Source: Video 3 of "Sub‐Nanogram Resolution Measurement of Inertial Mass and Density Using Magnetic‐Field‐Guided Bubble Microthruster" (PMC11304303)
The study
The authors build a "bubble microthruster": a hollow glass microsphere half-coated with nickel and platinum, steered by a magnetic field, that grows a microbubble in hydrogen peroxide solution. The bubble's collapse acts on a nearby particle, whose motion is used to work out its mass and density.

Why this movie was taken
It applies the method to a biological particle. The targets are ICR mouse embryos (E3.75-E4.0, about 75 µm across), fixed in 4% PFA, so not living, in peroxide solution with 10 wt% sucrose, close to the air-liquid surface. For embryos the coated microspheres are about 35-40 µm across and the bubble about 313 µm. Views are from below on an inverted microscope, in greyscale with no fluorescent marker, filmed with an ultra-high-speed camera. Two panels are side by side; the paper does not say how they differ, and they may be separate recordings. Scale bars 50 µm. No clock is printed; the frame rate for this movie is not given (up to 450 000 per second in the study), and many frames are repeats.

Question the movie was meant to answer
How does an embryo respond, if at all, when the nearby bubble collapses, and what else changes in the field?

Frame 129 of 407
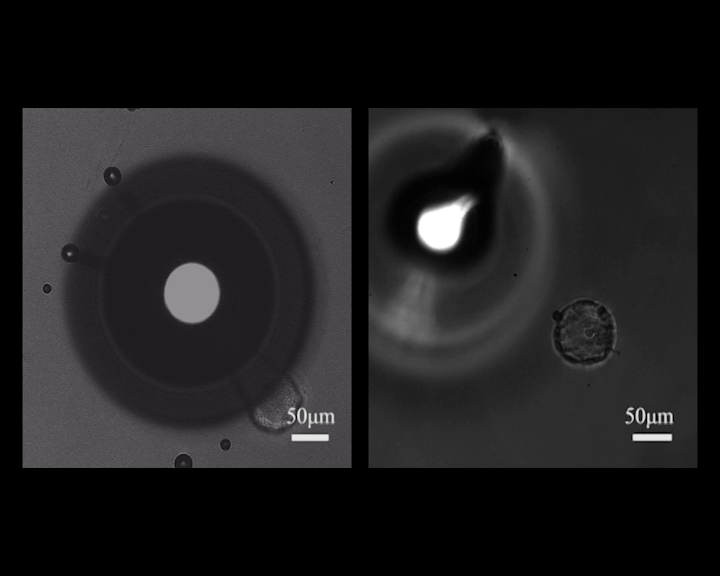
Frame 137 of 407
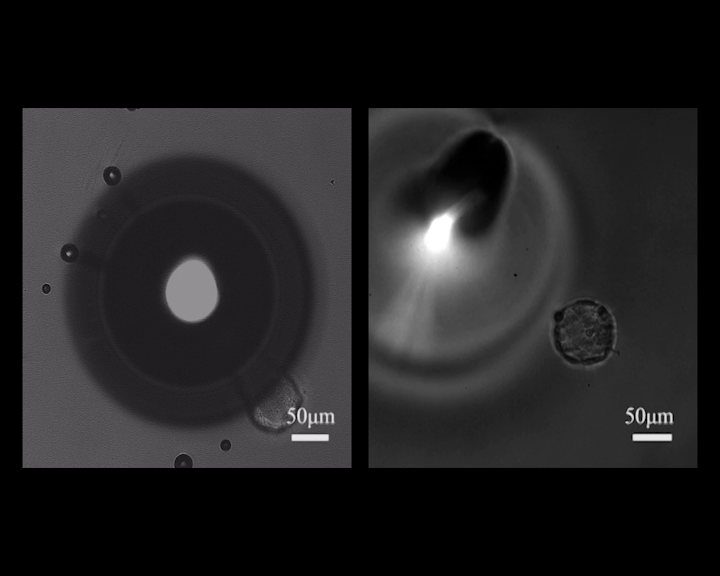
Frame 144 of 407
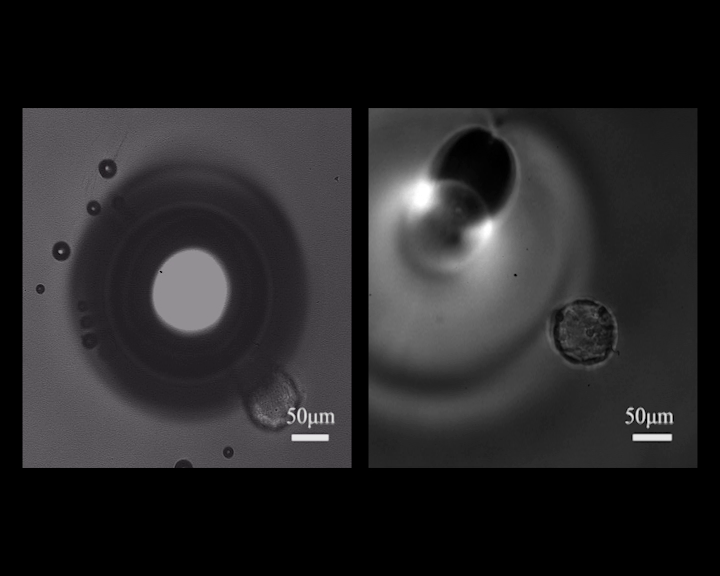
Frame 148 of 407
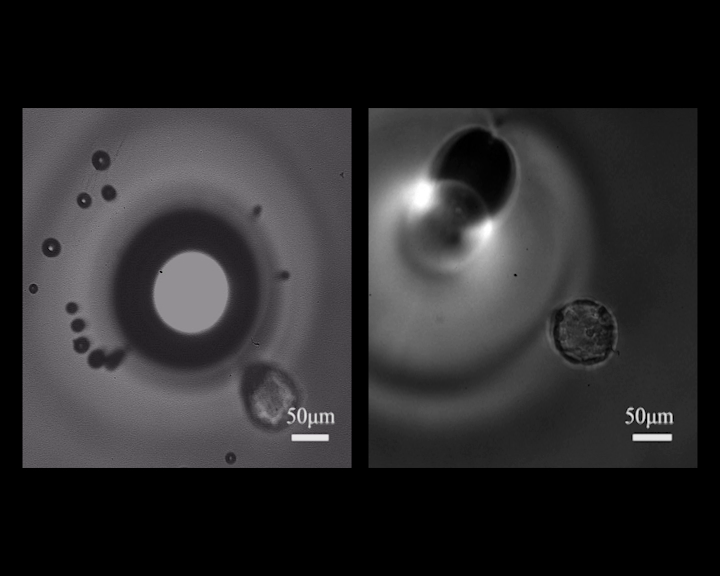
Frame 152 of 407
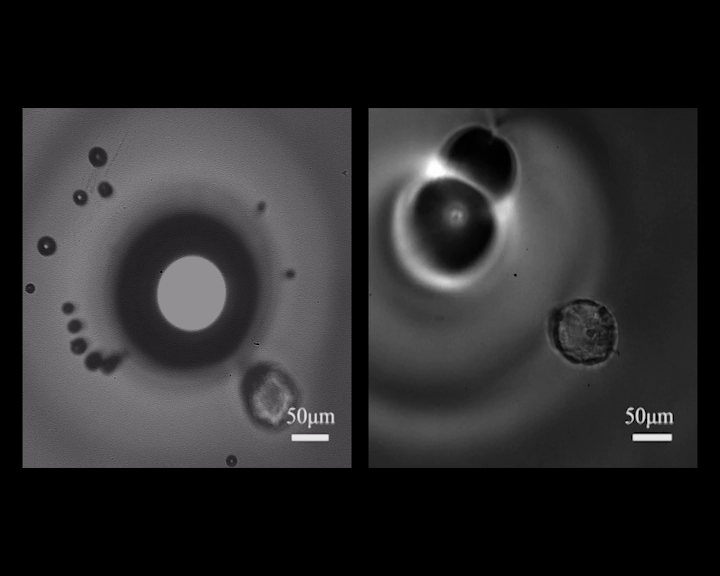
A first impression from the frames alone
The fixed embryo may roll as well as translate. Seen: the small body starts at the rim, stands clear of it at about 184-209, returns, and from about 279-407 a dark round spot lies inside the embryo's outline on that side. The interior also changes from evenly granular to a pattern with cross-lines and a pale rim. Inference: a body carried from the equator onto the face toward the viewer, with new internal features coming into view, is what rotation about an in-plane axis would produce. A shear flow near the surface could supply the torque. Energy put into rotation would not appear in centre-of-mass tracking. Refocusing by the flattening surface, or an independent body sliding over the embryo, could look the same.

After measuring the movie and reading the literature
Embryo interior shifts outward after a bubble bursts
In the one recording where it can be measured, marks inside a fixed embryo shift a few micrometres away from the burst bubble relative to the embryo's outline and stay shifted, which could be a small roll of roughly 5-10 degrees but could equally be the contents sliding inside the outer layer.

What cannot be shown comes first. The data do not tell a roll of the whole embryo from its contents sliding inside the outer rim: both models fit about equally well, and a plain cone fits slightly better than either. It rests on one embryo and one collapse. The other two movies contain no embryo and the left panel is obscured.

The first reader saw a small dark body on the bubble-facing rim move out, return, and end inside the outline while the texture changed. The path is confirmed: 31 px from the embryo centre before collapse, up to 39 px at frames 160-202, 33 px at 209, 26 px at 249-264, 29 px at the end. The texture change is partly as described. The same ring, rim body and notch remain visible throughout, and the pale rim was there from the start.

There are two phases. Frames 144-209 are mostly reversible: texture stretches by up to 15% and relaxes, and the match to the first image falls to 0.59 and recovers to 0.74. The ring hardly moves while the edge body swings out, so this is not a rigid roll. The cause was not separated.

From about 209 to 315 the interior shifts relative to the rim by some 5 px (6-7 µm) along the line away from the bubble. In 209-264, 34 of 35 core points move further out than the rim; in the control interval 295-407 it is 17 of 37. The shift remains after the field has become even again, which argues against surface-wave optics, though most of it arises while the field is still uneven.

Read as a roll, it is 5-8 degrees, or 4-11 allowing for unknown depth; the fit recovers synthetic rolls to within about 2 degrees. Against it: correlation improves little, 2 of 12 half-embryo fits have the wrong sign, core and rim spin disagree over the whole movie (-3.6 and -1.2 degrees), and the edge body overshoots what the texture allows. Mechanism and sense of rotation are untested.

The paper's text, supplement and Figures 1, 2, 3, 5 and 6 report no rotation; Figure 6 plots velocity of the embryo only. Oscillating bubbles are known to rotate cells (PMC4814581). A small lasting roll after one collapse would be a new case of that kind, of interest mainly for the mass measurement. Surface beads tracked in depth would decide.

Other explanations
(a) Contents sliding or shearing inside the outer rim, no body rotation (about 30%). For: a sliding core fits as well as a roll; core and rim spin differ over 125-407. Against: the edge body also ends further in, though it may be loose.
(b) Depth-dependent optical displacement by surface waves or oblique light (about 20%). For: most of the shift happens while the field around the embryo is uneven (sector range/mean 0.67 at 209, 0.53 at 234, 0.26 at 264), and the waves are radial too; the authors report refraction-induced tracking errors. Against: the shift persists when the field is as even as at the start or more so (0.09-0.14 at 295-407; 0.20 at 125), and so small a bubble should barely tilt the surface (inference).
(c) Focus change alone (about 10%). For: interior contrast changes (SD/background 0.25, 0.23, 0.38, 0.30 at 125, 209, 264, 407). Against: it should not give a smooth one-way shift in 34 of 35 core points.
(d) Edge body moving independently: likely at 144-202; does not explain the interior shift.
(e) Large roll carrying the body from equator onto the face: not supported; ring and upper-right body stay recognisable and move 2-3 px relative to the rim. The upper-right body lies near the roll axis, so it is a weak test.

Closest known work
Nearest opened: PMC4814581 (keyword passages): oscillating trapped microbubbles rotate HeLa cells and C. elegans in and out of plane. Same: bubble-driven flow turns cell-sized objects. Differs: continuous acoustic driving, many turns.
PMC5017491 (keyword passages): a velocity difference across yeast near a wall gives torque and rotation; steady slow flow.
PMC10384430 (keyword passages): bubble-propelled Janus motor, two-dimensional axisymmetric model, no particle roll reported in those passages.
PMC6265899 (title and opening only): acoustic rotation of swine oocytes.
Left as new, if it is rotation: a small lasting roll after a single collapse near a free surface. Eight searches showed no such report in titles or openings; most hits were not opened.

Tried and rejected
Roll versus sliding core: run, not separable. Large roll: starts up to 60 degrees converged at 8 degrees or less. In-plane spin alone: does not remove the core-rim shift. Edge-body tracks of checks discarded (drift onto the rim; search-corner output). Affine 125-407 (0.845 compression) not relied on, because 125-264 and 264-407 do not show it. First crop missed the lower embryo; redone in a check. Rotational energy not estimated: no clock in this movie.

